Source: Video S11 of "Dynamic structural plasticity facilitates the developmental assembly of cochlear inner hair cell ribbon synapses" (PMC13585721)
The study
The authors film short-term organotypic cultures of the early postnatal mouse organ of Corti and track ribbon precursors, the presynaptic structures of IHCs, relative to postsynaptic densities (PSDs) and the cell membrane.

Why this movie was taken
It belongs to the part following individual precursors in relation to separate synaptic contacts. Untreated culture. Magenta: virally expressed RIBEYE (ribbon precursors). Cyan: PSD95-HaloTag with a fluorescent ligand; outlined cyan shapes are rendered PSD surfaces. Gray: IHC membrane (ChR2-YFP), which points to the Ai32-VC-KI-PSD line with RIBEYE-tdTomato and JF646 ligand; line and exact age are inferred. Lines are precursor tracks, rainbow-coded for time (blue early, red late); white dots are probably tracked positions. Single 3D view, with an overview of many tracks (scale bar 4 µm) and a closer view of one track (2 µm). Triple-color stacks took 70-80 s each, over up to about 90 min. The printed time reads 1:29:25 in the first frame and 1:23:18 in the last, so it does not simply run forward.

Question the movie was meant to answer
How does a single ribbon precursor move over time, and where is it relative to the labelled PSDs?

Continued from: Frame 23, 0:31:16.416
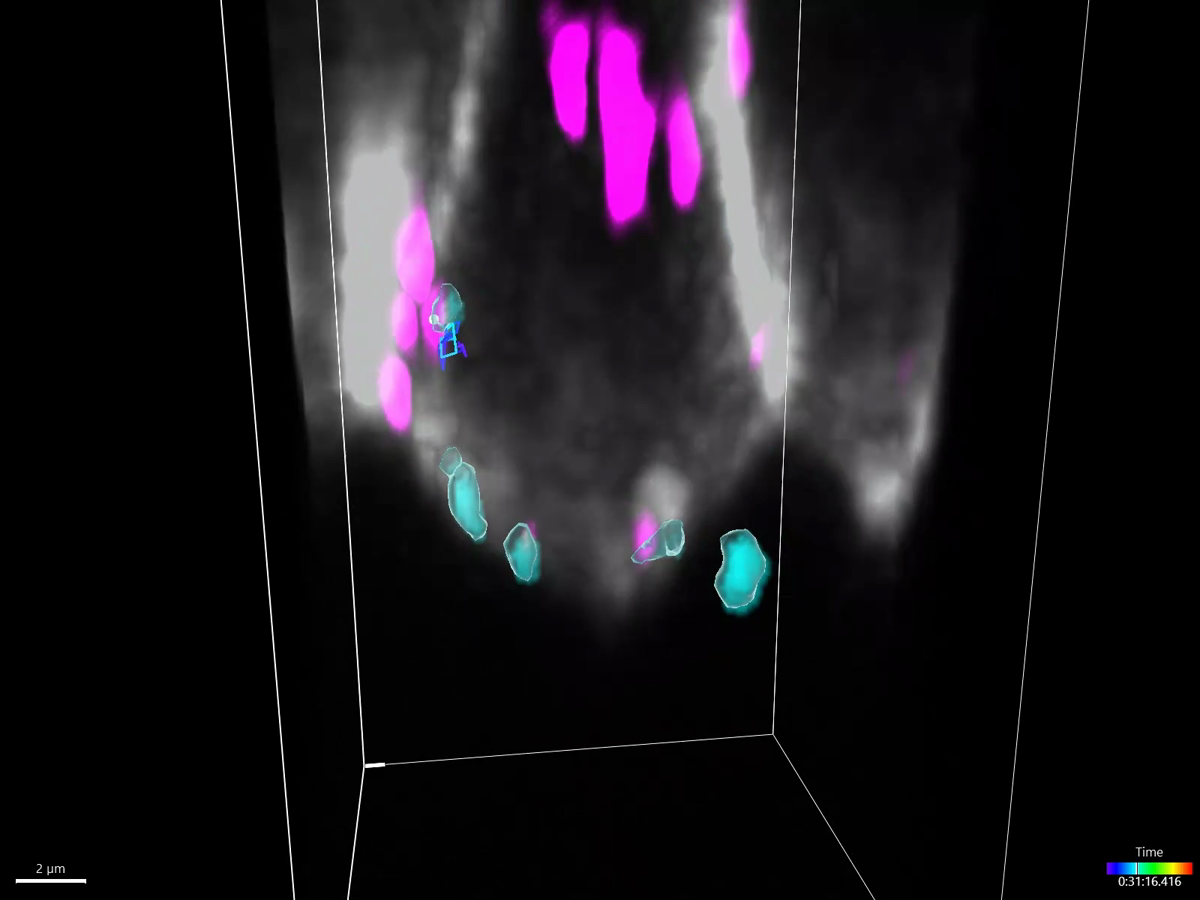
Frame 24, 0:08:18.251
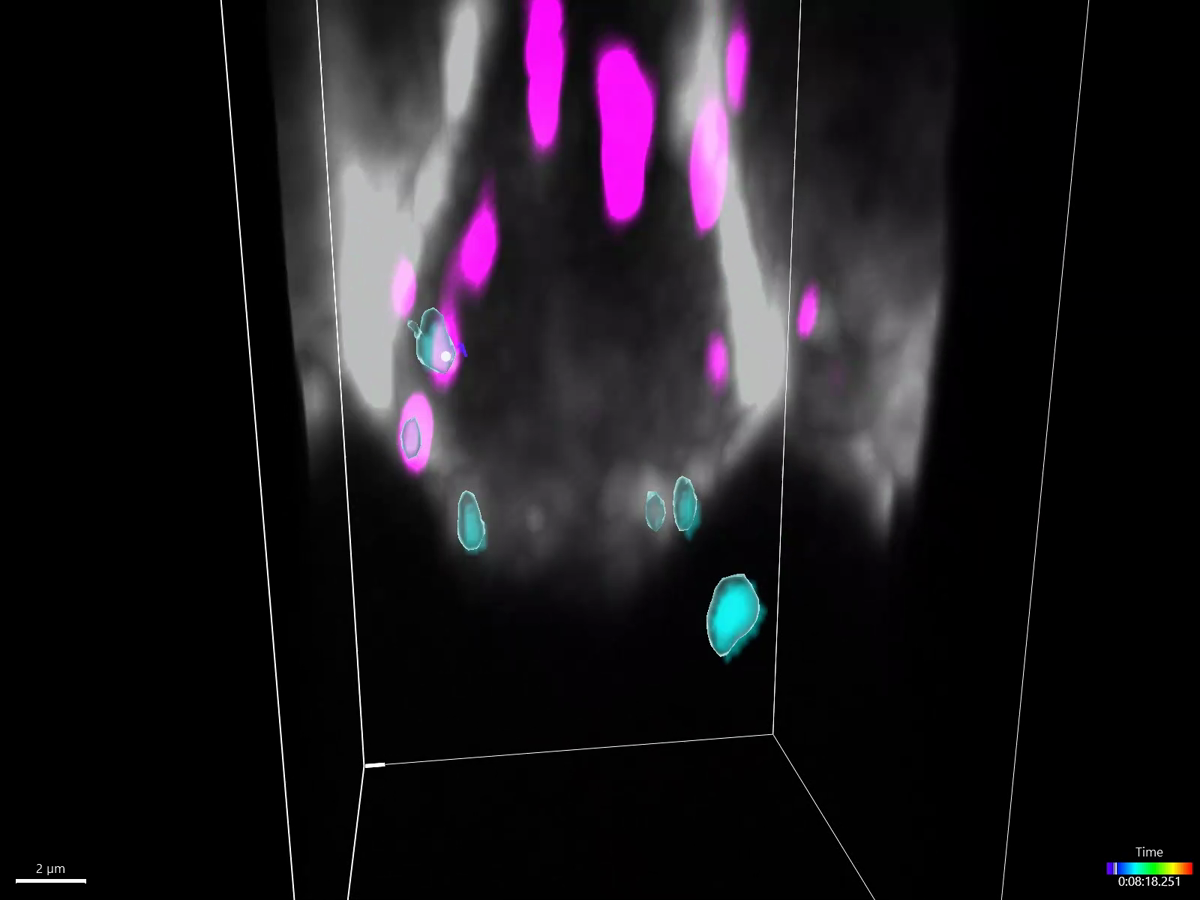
Another backward step of 23 minutes shows the precursor already at the hair cell's flank PSD. Its track is still under about 1 µm long, and its tracked position lies where RIBEYE and the PSD outline overlap. Read forward, it remained near this flank site from 8 to 54 minutes, favouring long local retention over a brief stop. From 8 to 31 minutes, precursor and PSD both end about 1 µm nearer the apex, but the precursor lies on opposite sides of the PSD. That fits a loose tether, although tissue drift could carry both.

A faint RIBEYE strand links the precursor to a larger body above it and is not evident at 31 minutes. This could be a fission or fusion intermediate, or merely axial blur.

Correction: the basal pair I called stable has no clear RIBEYE at 8 minutes. Material probably arrived before 31 minutes, although changed PSD outlines make identities uncertain.

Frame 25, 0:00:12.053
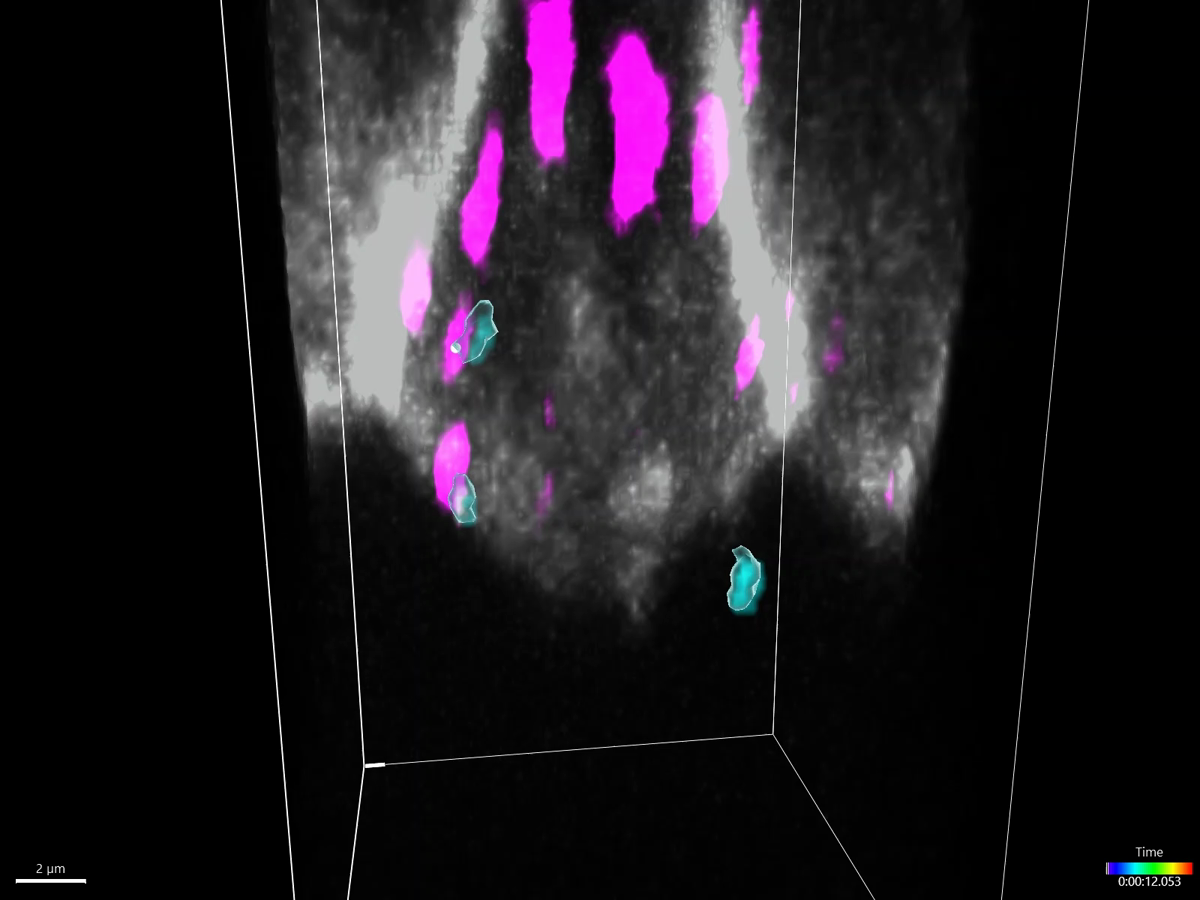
A final backward step of 8 minutes reaches the start of recording, and the precursor is already beside the hair cell's flank PSD. Its arrival therefore went unrecorded, and local retention spans all sampled times from 0 to 54 minutes.

Read forward, the precursor shifts only about 0.3 µm, similar to nearby RIBEYE bodies, so little of this is clearly its own transport. The PSD outline moves over 1 µm toward the flank, swapping sides with the precursor. As PSD95 marks afferent boutons, a PSD projected over the cell interior probably lies on its front or back face. Loose association still fits, but a segmentation change could contribute.

The larger RIBEYE body above begins clearly separate and comes about 1 µm closer by 8 minutes. This weakens my fission reading of the strand, favouring transient contact, attempted fusion or blur.

Several basal PSDs outlined at 8 minutes are absent here. Detection differences are likelier than rapid assembly, so missing outlines cannot establish missing synapses.

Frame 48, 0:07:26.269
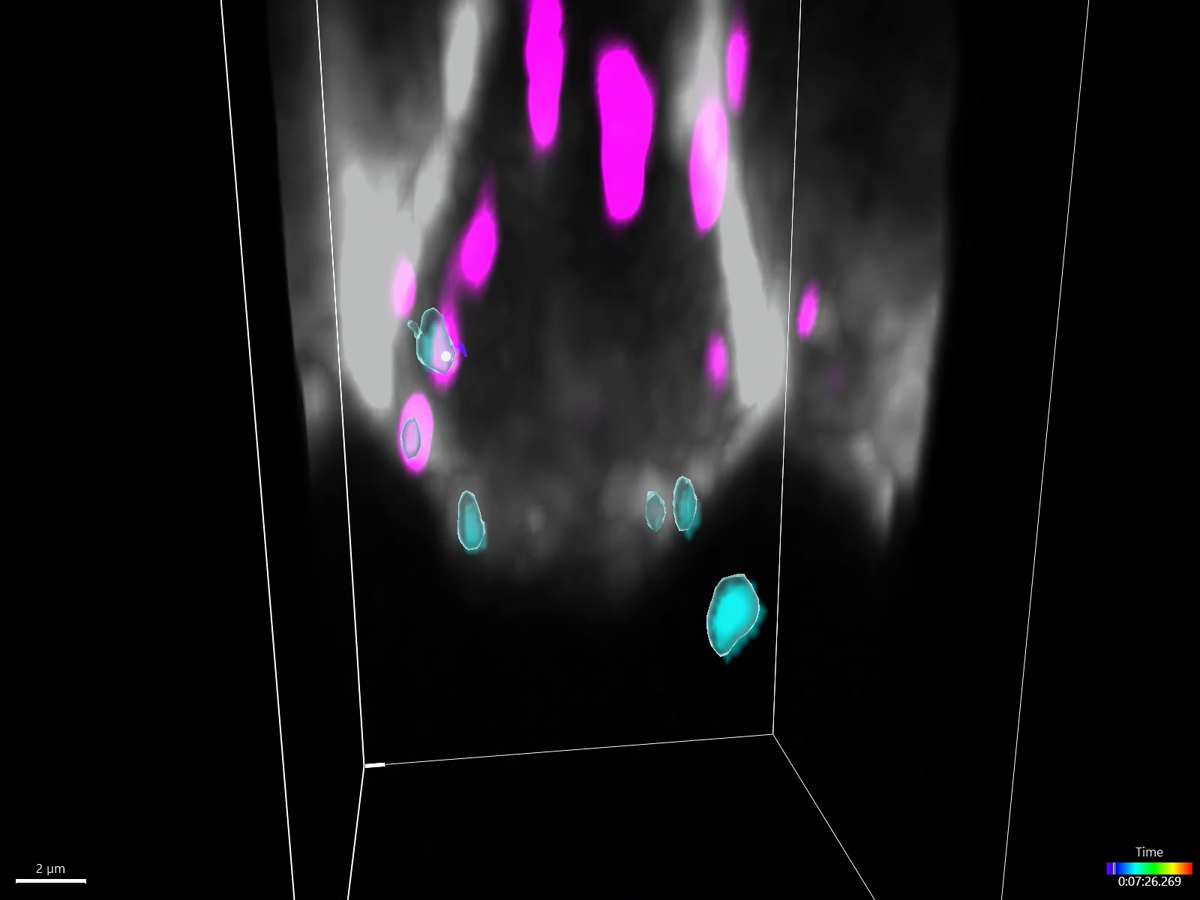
The clock now runs forward, and in each stack the tracked precursor stays within about 0.5 µm of its starting position, overlapping or abutting the flank PSD. This strengthens retention over transport, since it makes no directed run. The PSD outline passes gradually over the precursor, from its interior side to its flank side, but also changes size abruptly. Loose attachment or a shift of the bouton over the membrane could explain this, with fluctuating detection adding to it.

The larger RIBEYE body above comes close by about 3 minutes and remains a separate body, with a faint strand bridging the two at 7 minutes. Contact or exchange of material is possible, but no fusion is visible.

Just below, a second RIBEYE body sits with its own PSD and shifts about 1 µm with it, as expected for an attached pair carried by local cell deformation. Its PSD outline disappears around 4-5 minutes and returns while RIBEYE persists, supporting detection loss over synapse turnover. The basal outlines that appear meanwhile may be similar recoveries.

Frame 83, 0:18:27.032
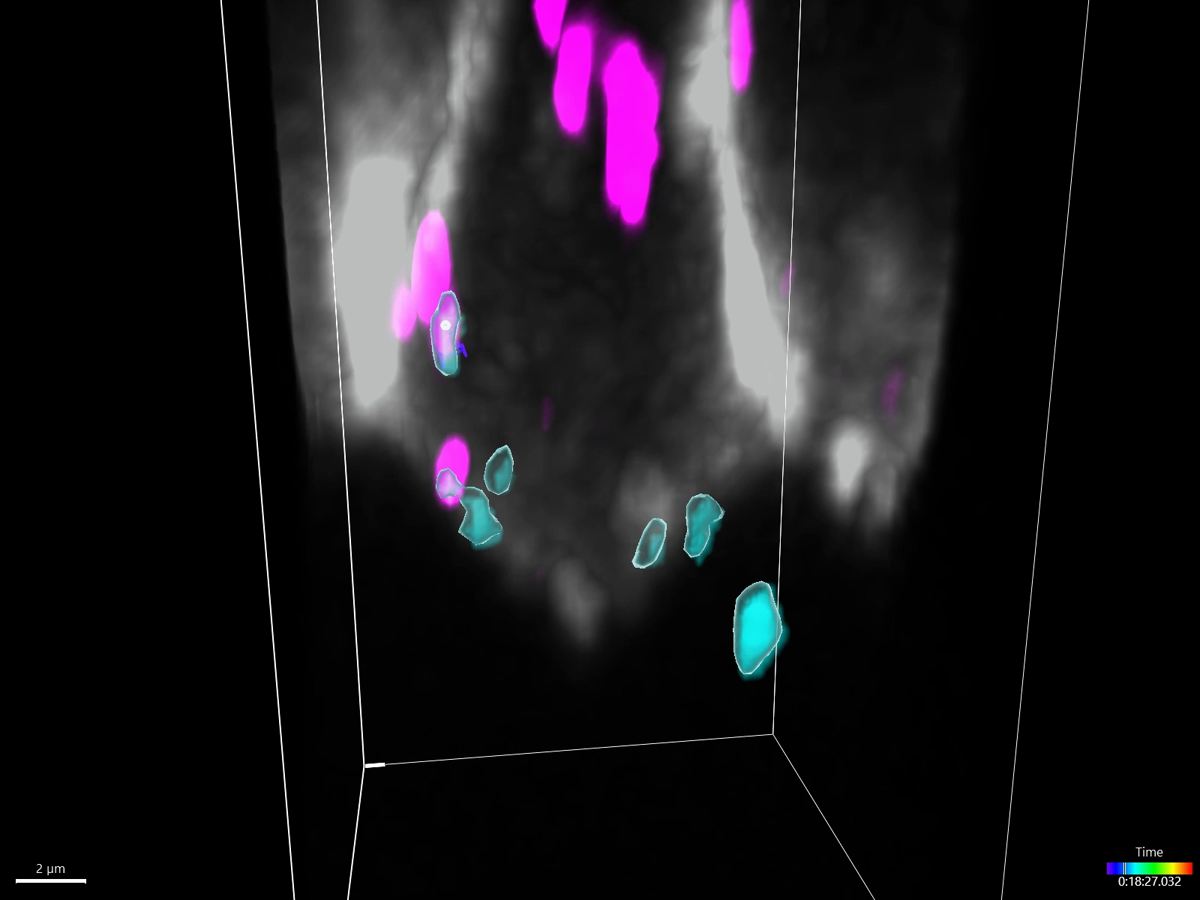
The precursor is still held at the hair cell's flank PSD, with some freedom to move within that contact. Its tracked position stays in or against the PSD outline while shifting almost 1 µm toward the apex, mostly around 11-13 minutes. The PSD's centre moves much less, so the precursor goes from its basal end toward its apical end. A loose tether allowing sliding along the membrane would fit, although this is also the probable axis of axial blur.

The second RIBEYE-PSD pair shifts over 1 µm the opposite way, toward the base. Uniform drift cannot produce both movements; local membrane deformation or separate transport could. The pair's two parts also change their relative arrangement, so I was too quick to treat it as a rigid unit.

The larger RIBEYE body descends gradually along the flank and abuts the precursor by 16-18 minutes. Both remain distinguishable, so contact is supported but not fusion.

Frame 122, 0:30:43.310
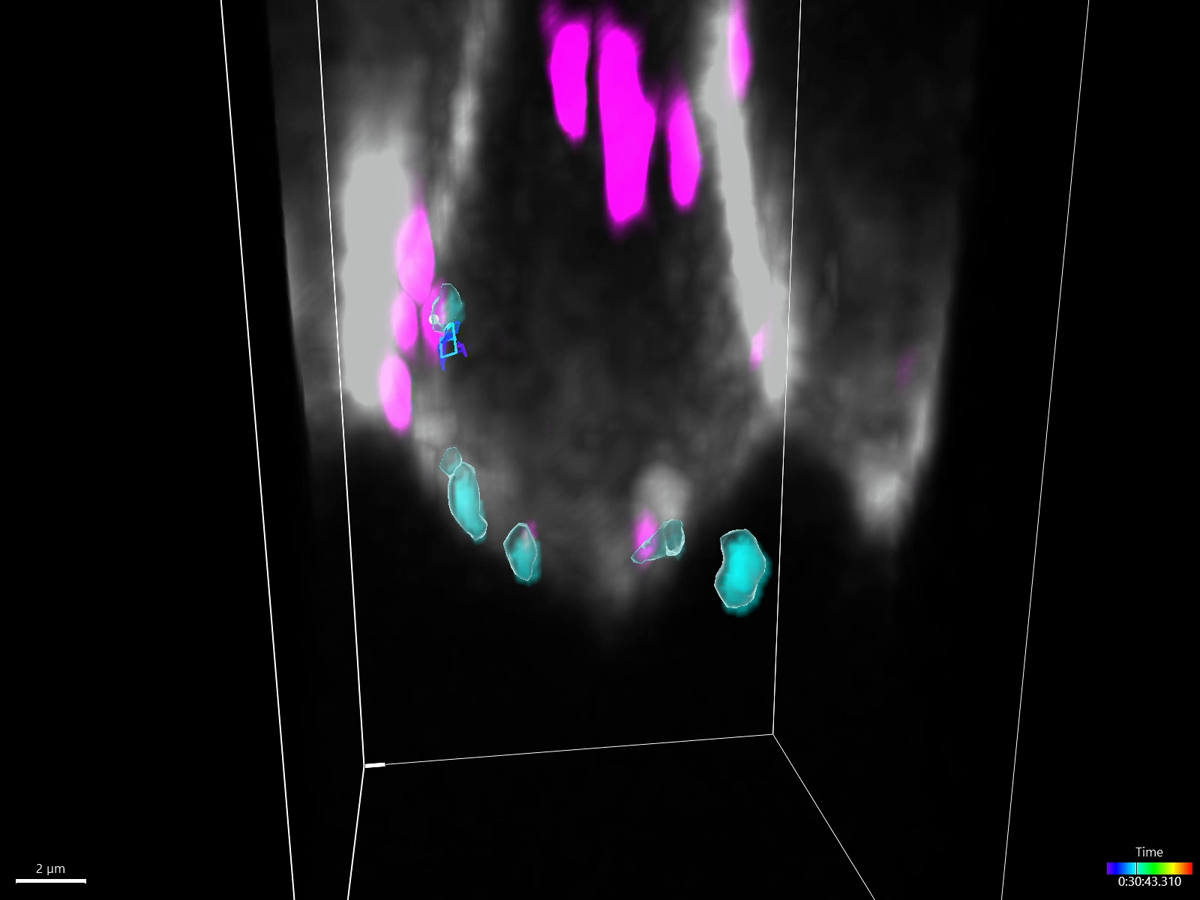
The tracked precursor stays held at the hair cell's flank contact without being fixed in place. It shifts by less than about 1 µm, yet it sits at the apical end of the PSD outline near 25 minutes, the basal end near 28, and the outer edge by 31. This fits a loose tether, with changes in PSD detection adding to the apparent movement.

Its neighbour below behaves differently. That RIBEYE body overlaps a PSD until about 27 minutes, then moves roughly 2 µm toward the apex and outer flank within 4 minutes, while PSD signal remains near its former site. So my reading of these two as an attached pair no longer holds: the precursor probably detached, although depth could hide earlier separation.

The larger RIBEYE body briefly merges in outline with the small one beside it, then both are distinct again, favouring transient contact or overlap over lasting fusion. At the base, RIBEYE material turns up in two places. A small body is visible from about 23 minutes, at first with no PSD outlined beside it and against one from about 27. A second appears beside another PSD at about 29-31 minutes. Both suggest recent arrival, the second perhaps the precursor whose isolated track descended early, though growth above the detection level would look alike.

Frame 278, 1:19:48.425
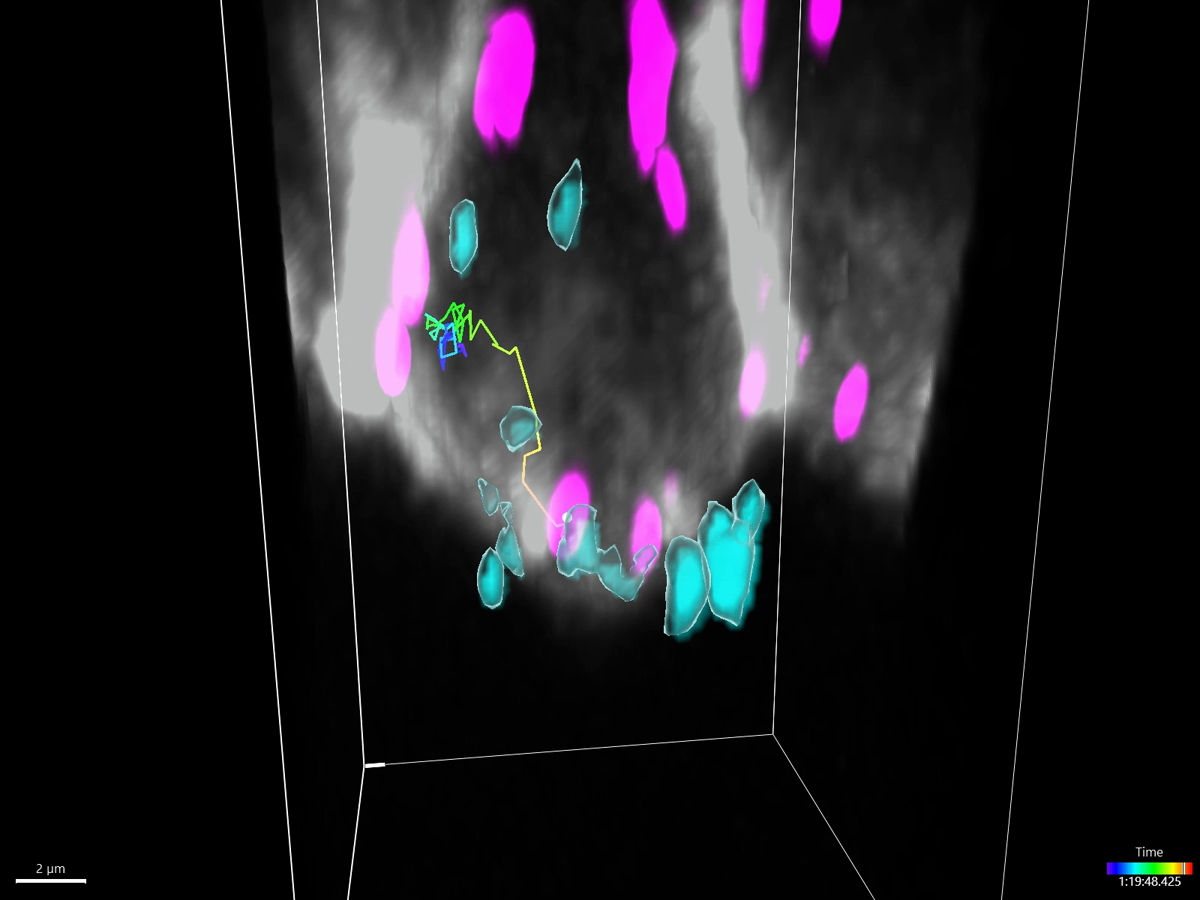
The tracked precursor leaves its long flank residence and relocates to the hair cell's base, in a stop-and-go fashion. Until about 1:02 it wanders within about 1.3 µm of its starting point, overlapping or abutting the flank PSD, while edging from the membrane toward the cell interior. It leaves the PSD outline at about 1:03, touches its edge once more, and hovers beside it until 1:07. It then descends nearly 3 µm over three stacks, about 2.1 µm of this in one step, or roughly 30 nm per second. A short sideways shift and about 2 µm more bring it to the base by 1:14-1:15. In mouse IHCs, microtubule-associated precursors average about 5 nm per second in stop-and-go bursts, and others about 100 (PMC11042220), so speed alone does not identify a motor. A tether probably released it first, but the trigger is unseen.

PSD signal stays at the flank for several minutes after the precursor has separated, so loss of PSD95 is unlikely to have freed it. That signal later resolves into one outline further apical and one further basal. The precursor abuts the basal one for a single stack near 1:12 and moves on.

At the base it meets a small RIBEYE body that had lain beside a PSD for most of an hour. By 1:15 this body is no longer separate and the precursor looks larger. That fits fusion, though overlap in depth is possible. From about 1:16 the precursor overlaps a basal PSD, while a larger resident RIBEYE body about 2 µm away stays separate.

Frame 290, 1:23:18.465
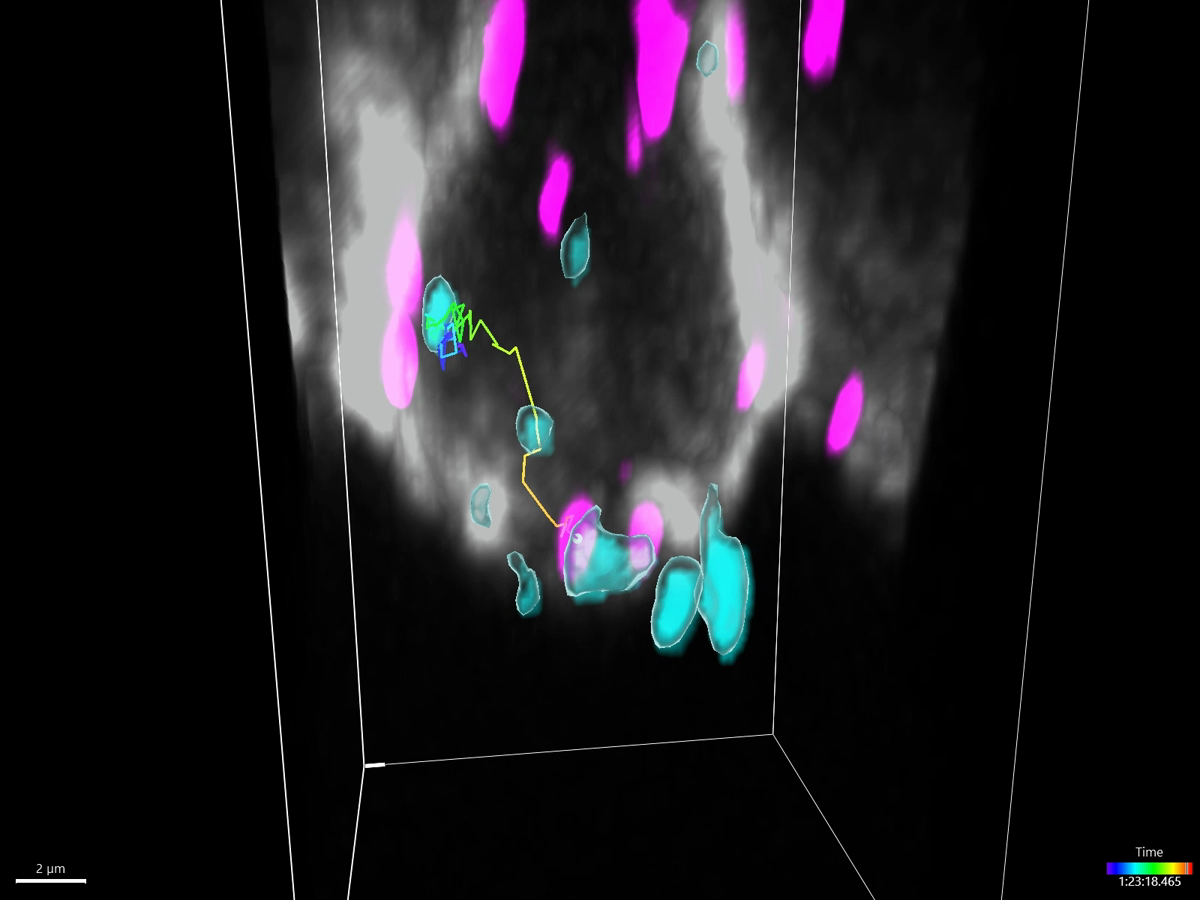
The tracked precursor stays at the hair cell's base, supporting retention after delivery. Its tracked position shifts only about 0.6 µm, further into the basal PSD outline, in steps far smaller than its descent. Capture or loose tethering fits, but about seven minutes at this PSD is short beside its stay of about an hour at the flank, so permanent docking is unproven.

The basal PSD outline spans this precursor and the resident RIBEYE body beside it from about 1:21 to the end, and the two stay separate, about 2 µm apart. Two precursors could share one afferent contact, though closely spaced PSDs may simply have been segmented together.

The apical flank PSD moves stepwise about 2 µm back over the precursor's old site. This fits displacement of the bouton or tissue, and suggests that the flank contact persisted without this precursor, if the outline is the same PSD.

Over the probable nucleus, another RIBEYE body crosses from the opposite side of the cell, about 3.5 µm over three stacks. The last and longest step leaves it near another PSD. Precursors can thus change position quickly elsewhere in the cell, although that final jump makes the identity, and any association with the PSD, uncertain.

